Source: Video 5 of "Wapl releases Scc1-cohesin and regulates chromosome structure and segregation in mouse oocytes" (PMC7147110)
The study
The authors delete floxed genes in growing mouse oocytes with Zp3-Cre, after meiotic DNA replication and recombination are complete, to test what the cohesin-release factor Wapl and the cohesin subunit Scc1 do in oocytes.

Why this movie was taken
It belongs to a comparison of three genotypes: floxed control, Wapl knockout, and Wapl Scc1 double knockout. This one is the double knockout. A fully grown oocyte was injected with mRNA for H2B-mCherry (magenta, chromosomes) and 2×EGFP-CENP-C (green, centromeres), then released from prophase I arrest by washing out IBMX 2 h later. The grey channel looks like transmitted light, but the paper does not say so. Confocal stacks of 11 slices, 2 µm apart, were taken every 20 min; playback is 5 frames/s. Single panel; no clock or scale bar is visible in the two frames seen. The file may repeat frames (98 frames, about 50 distinct).

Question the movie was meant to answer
How do the chromosomes behave during the first meiotic division when both Wapl and Scc1 are missing?

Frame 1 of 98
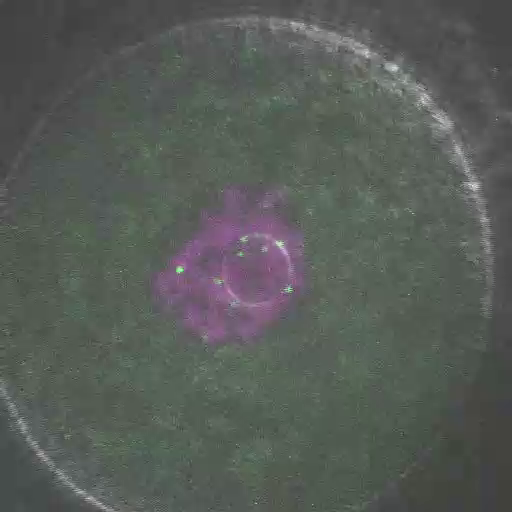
This is a fully grown mouse oocyte, still in or only just leaving prophase I arrest. Its nucleus, the germinal vesicle, holds H2B-mCherry mostly as a diffuse pool, with a thin rim of chromatin around a large, round nucleolus. Most CENP-C foci sit on or near that rim, with one bright focus farther out, as expected when centromeric heterochromatin gathers at the nucleolus in late growth. No separate condensed bivalents can be seen. The nuclear outline is lobed, so the envelope may be starting to give way, but the intact nucleolar rim argues that breakdown is not far advanced.

Normally, falling cAMP after IBMX removal lets Cdk1 become active, the envelope breaks down, and bivalents condense and align on a spindle. Homologues are held together by chiasmata, secured by arm cohesion from Rec8 cohesin. Separase cleaves Rec8 at anaphase I, and half the chromosomes leave in a polar body. In other cells, Scc1 cohesin extrudes chromatin loops and Wapl releases it; without Wapl, cohesin builds up and chromatin compacts into axial, thread-like structures.

Here both proteins should be depleted. If excess Scc1 cohesin causes the defects of Wapl loss, bivalents should resolve and segregate more normally. If Wapl acts mainly on Rec8, the defects should persist.

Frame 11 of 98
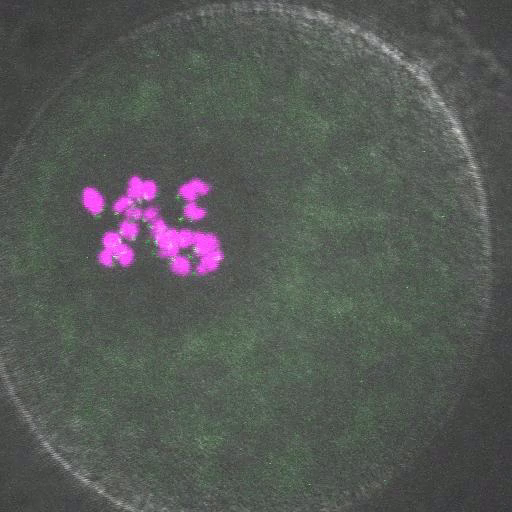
The oocyte has left prophase arrest and entered prometaphase I, probably within about 100 min if each time point is shown twice. The nucleolar rim disappears first, and chromatin becomes a ragged shell around hollow spaces. The diffuse H2B pool is then lost, as expected when Cdk1 drives envelope breakdown, and chromatin draws into a cluster of rods that shorten into compact, rounded bodies. Chromosomes can therefore individualise without Scc1 and Wapl, probably through condensin; brighter H2B reflects compaction and perhaps more translated reporter.

After crowding together, the chromosomes now spread apart again. Many CENP-C foci sit at their edges, often facing the interior of the group, suggesting that microtubules in a forming spindle are pushing chromosomes outward and engaging centromeres. The cleared cytoplasm around them fits a spindle zone excluding organelles, but tubulin is unlabelled. There is no metaphase plate yet, and bivalents cannot be reliably distinguished from separated homologues.

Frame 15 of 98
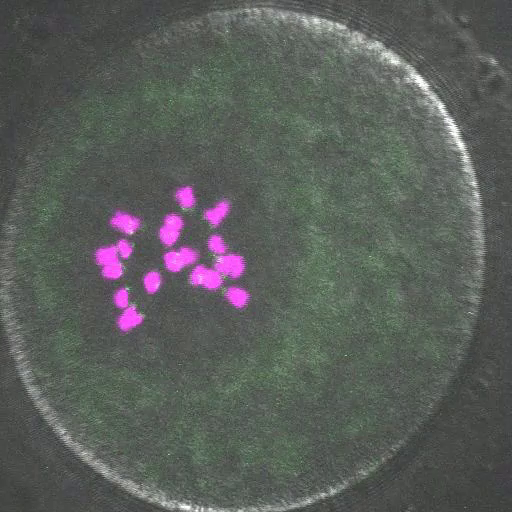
The oocyte stays in prometaphase I over roughly the next 40 min, and its chromosomes disperse further instead of gathering into a plate. Clumps that were still touching come apart mostly in the first half of the interval. The bodies then spread into a broad, loose array, several at its rim and a few inside.

Many CENP-C foci lie on the inward side of the peripheral bodies, with the arms outward. This is the arrangement seen in normal mouse oocytes when the early microtubule mass pushes chromosome arms outward while centromeres contact microtubules laterally. Probably the same happens here, so this stage seems not to need Scc1 or Wapl. Foci are not clearly stretched to opposite ends of each body, so most bivalents are probably not yet bioriented.

Only about 15 bodies or joined groups can be told apart. That gives no sign of wholesale separation into 40 univalents, but overlap and limited depth coverage leave open whether the smaller bodies are univalents or bivalents seen end-on.

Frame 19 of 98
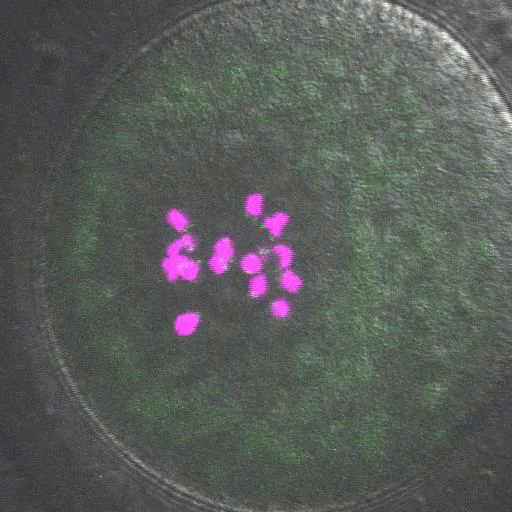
The oocyte remains in prometaphase I for roughly another 40 min. Its chromosomes keep changing position without forming a plate, as expected while microtubule attachments are still being made and corrected. Three neighbouring bodies draw into a tight row and are apart again by the end, so this contact is transient and not a lasting entanglement. On the opposite side, several bodies remain crowded together.

The array is still an open ring, perhaps slightly narrower, with many CENP-C foci facing inward. Probably the early spindle still holds chromosome arms at its surface, with stable biorientation yet to come. In normal mouse oocytes this phase also lasts hours, so the lack of alignment is not yet a defect.

Two bodies now look bent, one hooked and one crescent-shaped, which would fit bivalents curved around a chiasma, though overlap could mimic this. Only about 11 bodies or groups can be distinguished, probably because of overlap or depth; that gives no evidence that homologues have separated.

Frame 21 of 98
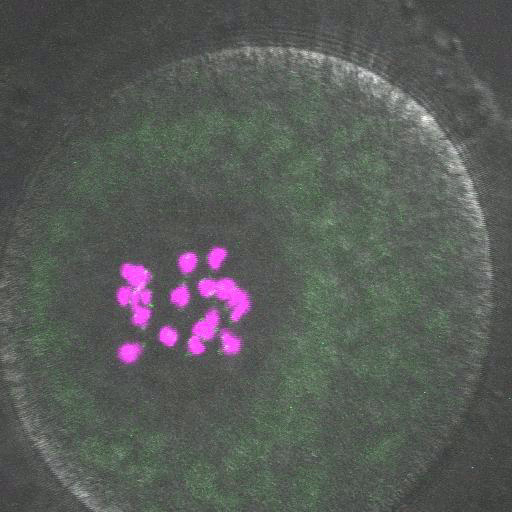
The oocyte is still in prometaphase I, and its chromosomes keep rearranging over what is probably a single 20-min time point. No plate has formed. The whole cell has shifted in the field and the chromosomes have kept roughly the same distance from the nearest cortex, so this is not spindle migration.

Some chromosomes now touch in a curved row, while the crowded group on the opposite side has loosened into several bodies around a few central CENP-C foci. Inward-facing centromeres still fit lateral attachment to a spindle mass with arms kept outside. Probably microtubules and motors are sliding chromosomes over its surface, making these contacts temporary, although fused outlines could also be overlap.

About 15 bodies or groups can be distinguished again, which supports overlap or depth as the reason for the lower count before. With fewer than 20 resolved, there is still no sign of general bivalent separation. The array looks slightly shorter along one axis, too small a change to call congression.

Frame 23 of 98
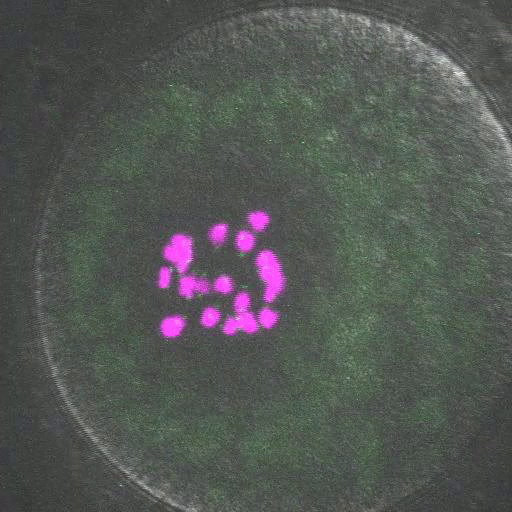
The oocyte stays in prometaphase I, and its chromosomes are still changing neighbours without congressing, over what is probably one 20-min time point. In the curved row, the chromosome at one end has come free and moved outward, while the rest remain joined as a long, bent body. The crowded group on the opposite side has also opened, leaving a small rod apart at its edge. Some of these contacts are therefore reversible, which argues against lasting entanglement there. The joined remainder could be touching bivalents or overlap.

CENP-C foci remain mostly on inward edges or in the spaces between chromosomes, so microtubules are probably still sliding centromeres laterally, before stable biorientation. About 15 bodies or groups can be distinguished, again giving no sign of general bivalent separation. The slight shortening of the array noted before has not continued, so it was not the start of congression. The chromosomes also remain about as far from the nearest cortex, so there is no spindle migration yet.

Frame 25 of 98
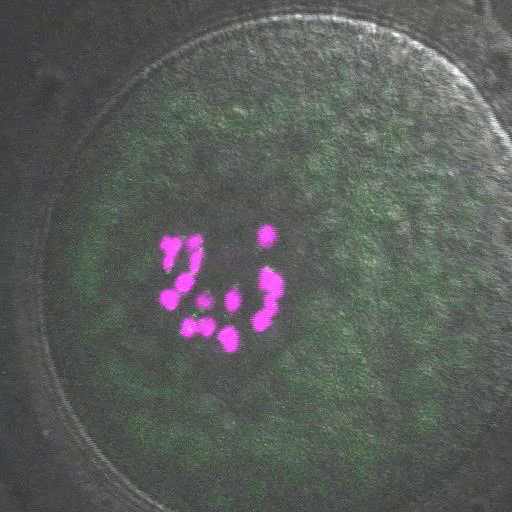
The oocyte is still in prometaphase I, and over what is probably one 20-min time point its chromosomes regroup without congressing. The ring has opened on one side: chromosomes that closed it have moved away or out of the imaged depth, leaving a single isolated body between the gap and the long curved row. On the opposite flank, the compact clump and its neighbours have become a forked body and a slender rod lying roughly parallel, with two round bodies strung below. Attachments are therefore probably still turning over, with motors carrying chromosomes around the spindle surface.

A few CENP-C foci now sit at the tips of elongated bodies, which could be early pulling on bivalents, but no clear pair marks opposite ends, and several foci still cluster between chromosomes. The long row on the other flank persists, by touching or overlap. About 12 bodies or groups are distinguishable, giving no sign of general homologue separation. The array has moved with the whole cell, so spindle migration is not evident.

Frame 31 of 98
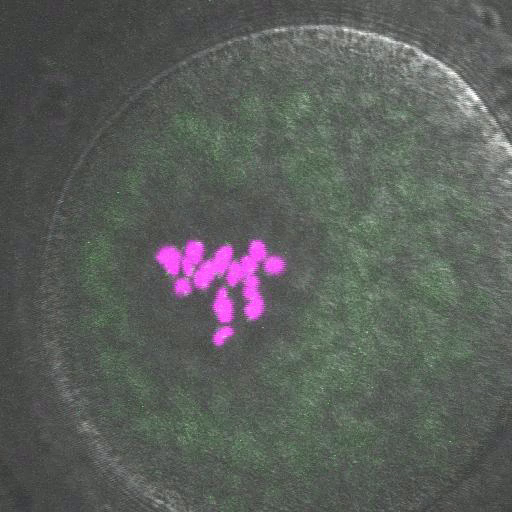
The oocyte has probably begun congression, the first clear advance toward metaphase I over roughly an hour. The open ring is lost in the first 20 min or so, as chromosomes fill its hollow centre and gather into a broad band. They then pack more closely, and several elongated bodies come to lie side by side across the band. This fits microtubules taking hold of centromeres and starting to stretch bivalents along a spindle axis, so much of the congression machinery seems to work without Scc1 and Wapl. Part of the rapid change could instead be the spindle turning, so that a belt of chromosomes is seen edge-on.

Alignment is incomplete: a short file of chromosomes trails from one side of the band, and its outermost small body stays apart throughout. These may be late congressing, perhaps near a pole, or univalents. CENP-C foci are now too faint to show biorientation. About 13–17 bodies or groups can be distinguished, again without sign of general homologue separation.

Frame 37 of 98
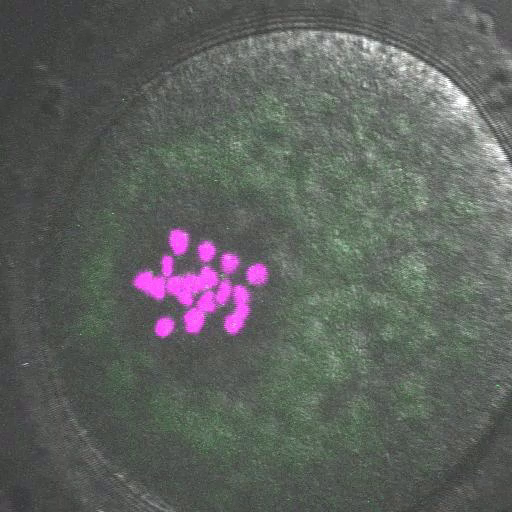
The oocyte is still in prometaphase I: over about an hour, the band it had formed opens out again and no stable metaphase plate follows. Chromosomes at the band's edges separate within the first 20 min or so, then spread into a loose, patchy array. In the last step several central bodies draw into a dense row, while others stay scattered on both sides. My earlier reading of congression was therefore probably premature.

Either attachments were lost and remade, or the forming spindle has turned so a belt first seen edge-on is now seen obliquely. The many rounded outlines would suit bivalents viewed end-on. CENP-C is too weak to distinguish these.

The trailing file has been partly taken back into the array, so those chromosomes can still move, but one small round body stays isolated. About 13–16 bodies or groups remain distinguishable, with no general homologue separation. The array may have moved slightly closer to the nearest cortex, too little to call spindle migration.

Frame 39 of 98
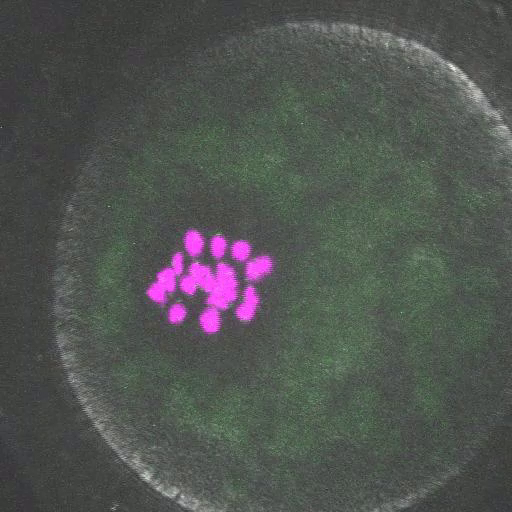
The oocyte is still in prometaphase I or approaching metaphase I, but over what is probably one 20-min time point most of its chromosomes keep their neighbours. The outer bodies can nearly all be followed as an arc around the group, while the inner ones gather into a dense, curved cluster and the array becomes slightly rounder. This is calmer than the earlier reshuffling, and favours the view that the spindle has turned, so that a loose belt or plate is now seen obliquely or nearly end-on. Attachments may also be becoming more stable, but without visible CENP-C pairs or labelled tubulin, biorientation cannot be judged.

One outer body changes from round to elongated, as a tilting bivalent would, although overlap could do the same. The isolated small body has moved closer to the group but stays separate. About 14 bodies can be estimated, still without sign of general homologue separation. The slight approach to the cortex noted before has not continued.

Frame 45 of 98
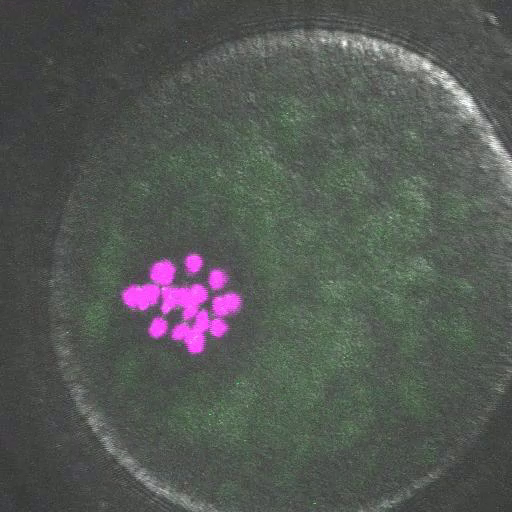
The oocyte is still in prometaphase I or approaching metaphase I, but over roughly an hour its chromosomes move closer to the nearest cortex, together with the cleared zone around them. The approach is gradual and larger in the last step, and it exceeds the drift of the whole cell. This could be the start of spindle migration, which in normal mouse oocytes depends on actin and prepares for polar body extrusion, though it is only a few micrometres and the spindle is unlabelled.

Within the group, individual bodies still change neighbours. The array first flattens, then rounds out again into outer bodies around a joined central row, so the calm I noted before was brief. Either attachments are still turning over or a loose plate is tilting; without visible CENP-C pairs, biorientation cannot be judged. About 14–16 bodies or groups are distinguishable, with no split into two sets, so neither anaphase nor general homologue separation has begun.

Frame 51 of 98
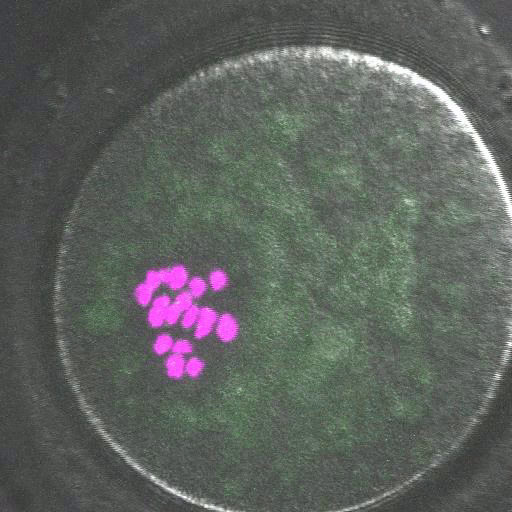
The oocyte is still in prometaphase I or approaching metaphase I. Over roughly an hour its chromosomes spread along an axis roughly parallel to the nearest cortex, instead of closing into one plate. Gaps widen through the first two time points, leaving an upper arc, a central group and a lower cluster of four. In the last step, several central bodies line up side by side with their long axes nearly parallel. This fits bivalents being stretched along a shared spindle axis, with the other two groups perhaps lying nearer the poles and still congressing. A tilted, loose plate could look similar, and without visible CENP-C pairs biorientation stays unproven.

About 16–18 bodies can be distinguished, approaching the 20 expected for intact bivalents, so there is no sign of general homologue separation. Three uneven groups do not look like anaphase. The chromosomes now move with the whole cell and keep the position they had reached, centred roughly 20 µm from the nearest cortex. The approach I described has therefore paused without reversing.

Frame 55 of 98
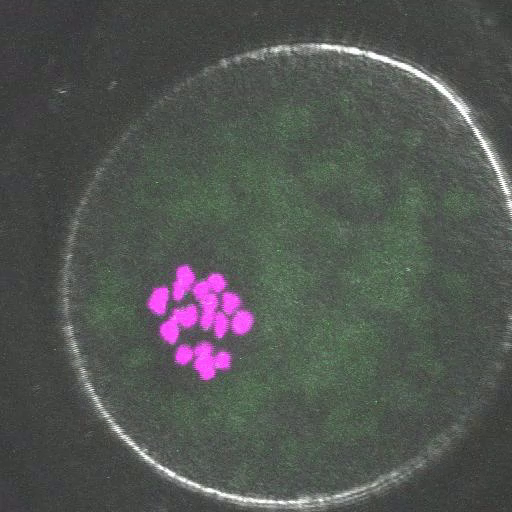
The oocyte is still in late prometaphase I or approaching metaphase I. Over roughly 40 min its chromosomes rearrange locally without closing into a plate. The upper arc breaks up mainly in the second step: the chromosome nearest the cortex comes free, while the one at the far end moves inward to join the central group. This fits partial congression with reversible contacts, though depth changes could contribute. Several central bodies remain slender and nearly parallel, as expected of bivalents under tension.

The lower cluster of four keeps its arrangement, so these chromosomes probably share a stable position, perhaps nearer a pole. About 15–16 bodies or groups are distinguishable, with no general homologue separation or anaphase.

Envelope breakdown was about 8.5 h ago. In other work, normal mouse oocytes enter anaphase I 7–9 h after breakdown (PMC6168559). Floxed control oocytes of this study, however, also still hold loose arrays of separate bivalents this late. The open array is therefore no evidence that losing Wapl and Scc1 delays alignment. The chromosomes come no closer to the cortex.

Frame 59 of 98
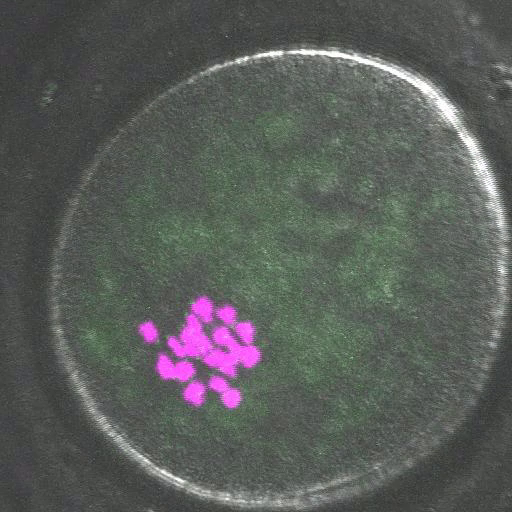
The oocyte is still in late prometaphase I or approaching metaphase I, and over roughly 40 min its inner chromosomes draw together while outer ones stay as a loose ring. The central rods first gather into two side-by-side sets, then pack into a denser, partly joined core. This fits continuing congression, or a loose plate turning toward an end-on view; CENP-C remains too weak to show biorientation.

The chromosome nearest the cortex becomes more isolated in the first step and stays out, so it probably lacks stable attachment; a univalent remains possible. The lower four also regroup, which weakens my suggestion that they held a stable position.

In the second step the whole group moves a few micrometres, mostly parallel to the cortex, while the cytoplasmic texture elsewhere moves little. The spindle is therefore probably shifting or rolling, without clear migration outward. About 15–16 bodies or groups are distinguishable, with neither anaphase nor general homologue separation.

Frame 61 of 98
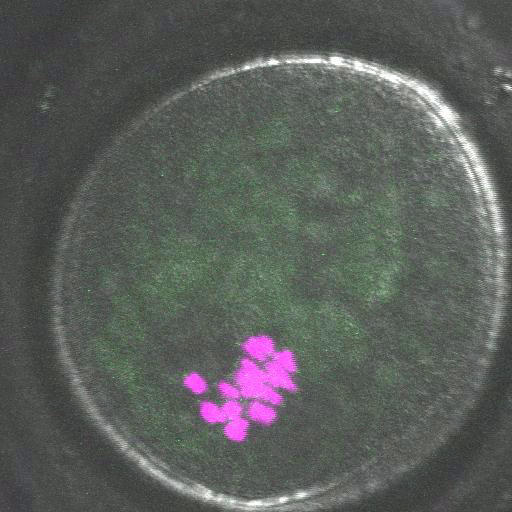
The oocyte is still in late prometaphase I or approaching metaphase I. Over probably one 20-min time point, its chromosomes draw into a narrower, oblique band. Several rods in or beside the dense core share a long axis across the band, as bivalents pulled toward opposite poles would. Darker cytoplasm on both flanks could mark the two spindle halves, so this is probably renewed congression, or a loose plate turned edge-on. A similar band opened out earlier, so it may not be stable.

The whole group also travels roughly 10 µm, mostly parallel to the cortex, while cytoplasmic landmarks and the cell outline move far less. Probably actin-driven forces or cytoplasmic flow are relocating the spindle, without clear outward migration.

The isolated chromosome moves with the group and keeps its distance, so it is probably carried by the spindle; this weakens my suggestion that it lacks stable attachment. It remains off the band, perhaps nearer a pole. Only about 11–13 bodies are distinguishable in the tighter packing, with no anaphase or general homologue separation.

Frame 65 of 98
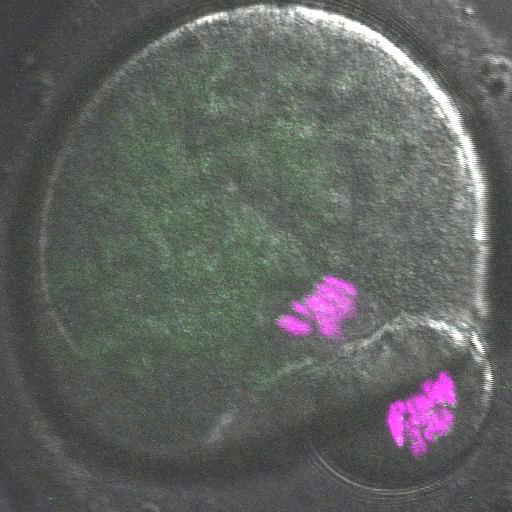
The oocyte has aligned its chromosomes and gone through anaphase I. Over the first 20 min, the band closes into a compact plate with one clump at its edge; the isolated body is no longer separate, so it had probably congressed. The plate also travels about another 9 µm, now partly outward, so that its centre comes from about 19 to 15 µm from the cortex. This fits actin-driven spindle migration, and the cortex facing the plate flattens, suggesting polarised actomyosin.

By the next time point, two chromosome sets lie roughly 25 µm apart, one in the oocyte and one in a forming polar body, divided by a deep furrow. Separase has therefore probably cleaved arm Rec8 and resolved the chiasmata. No bridge or lagging chromosome is visible, whereas Wapl-only oocytes of this study have chromatin stretched between the sets at this stage. This is consistent with Scc1 cohesin causing the defects of Wapl loss, but one oocyte cannot prove it. Equal numbers cannot be confirmed.

The polar body looks large. In normal oocytes the spindle is pushed farther out just after anaphase onset, and failure of that movement enlarges the polar body (PMC6168559); 20-min sampling cannot show whether it failed here. Anaphase comes about 10 h after breakdown. That is a little later than the 7–9 h reported elsewhere (PMC6168559) but close to the roughly 9 h of a floxed control here, so there is no clear delay.

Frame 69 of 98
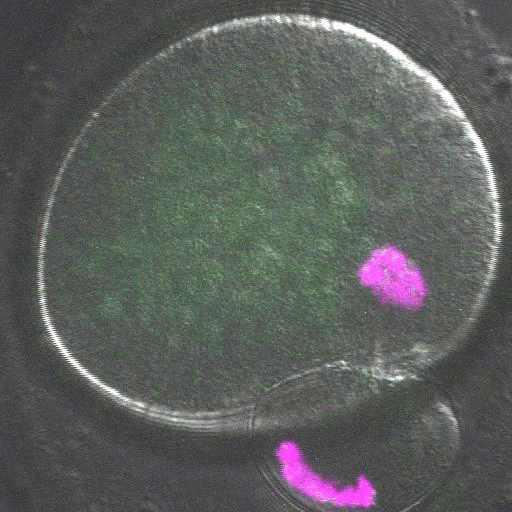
The oocyte completes the exit from meiosis I over roughly 40 min, and both chromosome sets clump into telophase-like masses. They move farther apart, from about 26 to 37 µm, as expected from continued late-anaphase spindle elongation and reshaping of the two cells. In the first step, rods are still visible in both sets; by the second, the oocyte's set has become one compact mass and the polar body's a smooth crescent near its outer cortex. Such clumping, normally without a nucleus reforming, precedes assembly of the meiosis II spindle in mouse oocytes.

The furrow narrows to a dense neck, probably around the compressed spindle midzone, while the flattened oocyte cortex rounds up as contractility presumably relaxes. The polar body remains large, and abscission cannot be judged.

No chromatin joins the sets and no chromosome is left between them, strengthening the case that chiasmata resolved without Scc1 and Wapl. Whether sister centromeres stay joined cannot be judged, because CENP-C foci are not resolved.

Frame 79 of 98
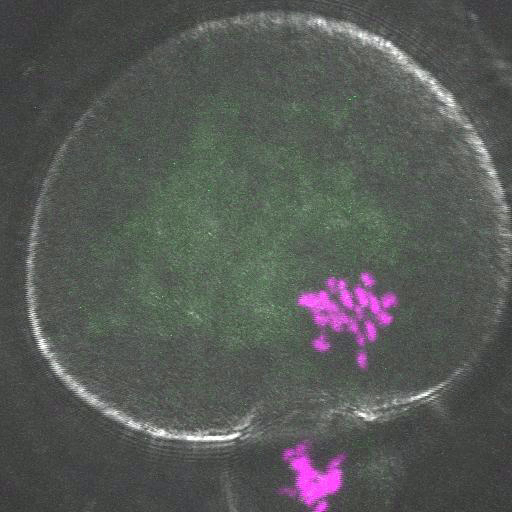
The oocyte has passed from meiosis I into what looks like prometaphase II over roughly 100 min, without an interphase nucleus reforming. Its telophase clump barely loosens in the first time point, then opens into separate rods and spreads. Probably Cdk1 rises again and a new spindle forms, with microtubules pushing and pulling the chromosomes apart.

The chromosomes next gather into a broad band, but a file of small bodies and one separate body extend toward the polar body. By the end these lie closer to the group, which fits late congression; no plate has formed. About 17–20 bodies can be distinguished, close to the 20 dyads expected. This gives no sign of wholesale sister separation, so centromeric Rec8 has probably survived, although overlap and unresolved CENP-C could hide some single chromatids.

The polar body's chromatin stays clumped, its smooth crescent becoming an irregular branched mass. The polar body remains attached to the oocyte, and abscission cannot be judged.

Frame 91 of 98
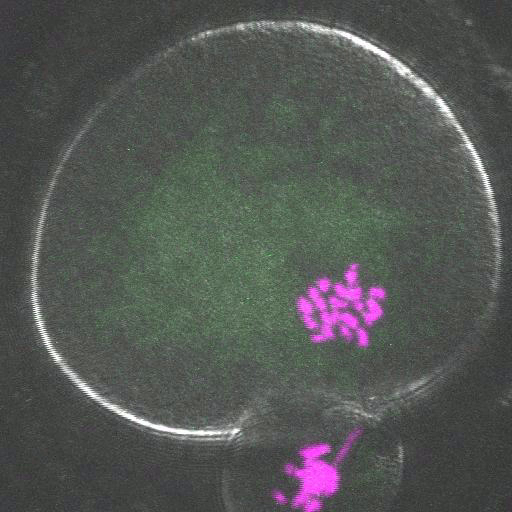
The oocyte stays in meiosis II over roughly two hours. It completes most congression but does not enter anaphase II. One chromosome on the polar-body side stands apart again about 40 min in, then rejoins within one time point. After that the chromosomes hold a rounded array of short rods, about 17–20 distinguishable, without splitting in two. This could be a loose metaphase II plate seen obliquely, with Emi2 probably restraining the APC/C as in normal eggs; prometaphase II remains possible. The persistent array and count further suggest that dyads are not falling apart wholesale, though CENP-C cannot confirm paired sister centromeres.

The polar body's chromatin sends a thin, straight strand to the neck from the first time point on, and it persists. No continuous chromatin was seen between the two sets at any earlier time point since anaphase, whereas Wapl-only oocytes of this study show clear bridges then. The strand is therefore more likely a chromosome arm drawn toward the neck later, perhaps along leftover midzone microtubules, than a bridge left from anaphase. It is not seen reaching the oocyte's set, but a faint link outside the imaged depth cannot be excluded. Abscission still cannot be judged.

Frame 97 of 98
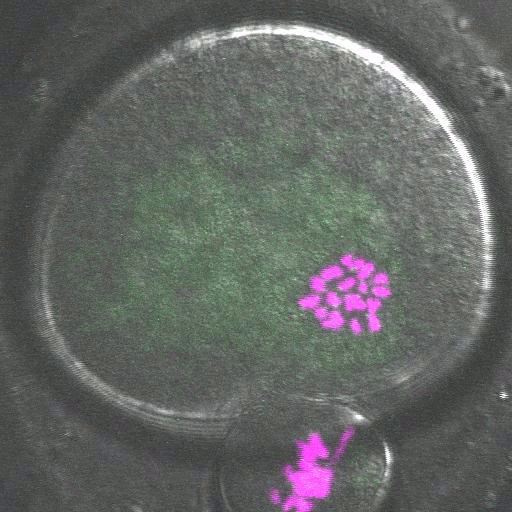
The oocyte remains arrested in meiosis II for roughly another hour, and its chromosomes settle into a clearer array without entering anaphase II. Over the first two time points, the slender, partly joined rods open into short, rounded bodies with gaps between them, then largely keep their arrangement. This suits a metaphase II plate turning toward an end-on view, although prometaphase II is still possible. About 17–20 bodies or groups are distinguishable, close to 20 dyads, so sister cohesion, probably through centromeric Rec8, seems to last without Scc1 or Wapl. CENP-C remains too faint to confirm paired sister centromeres.

The polar body's chromatin stays clumped, and its strand ends within the polar body's outline with no visible link to the oocyte's set. That favours a trapped or trailing arm over a continuous bridge, though depth limits this. The polar body's border looks more complete, but focus has changed, so abscission stays unproven. Whether losing Scc1 is what allowed this division requires the Wapl-only oocyte.

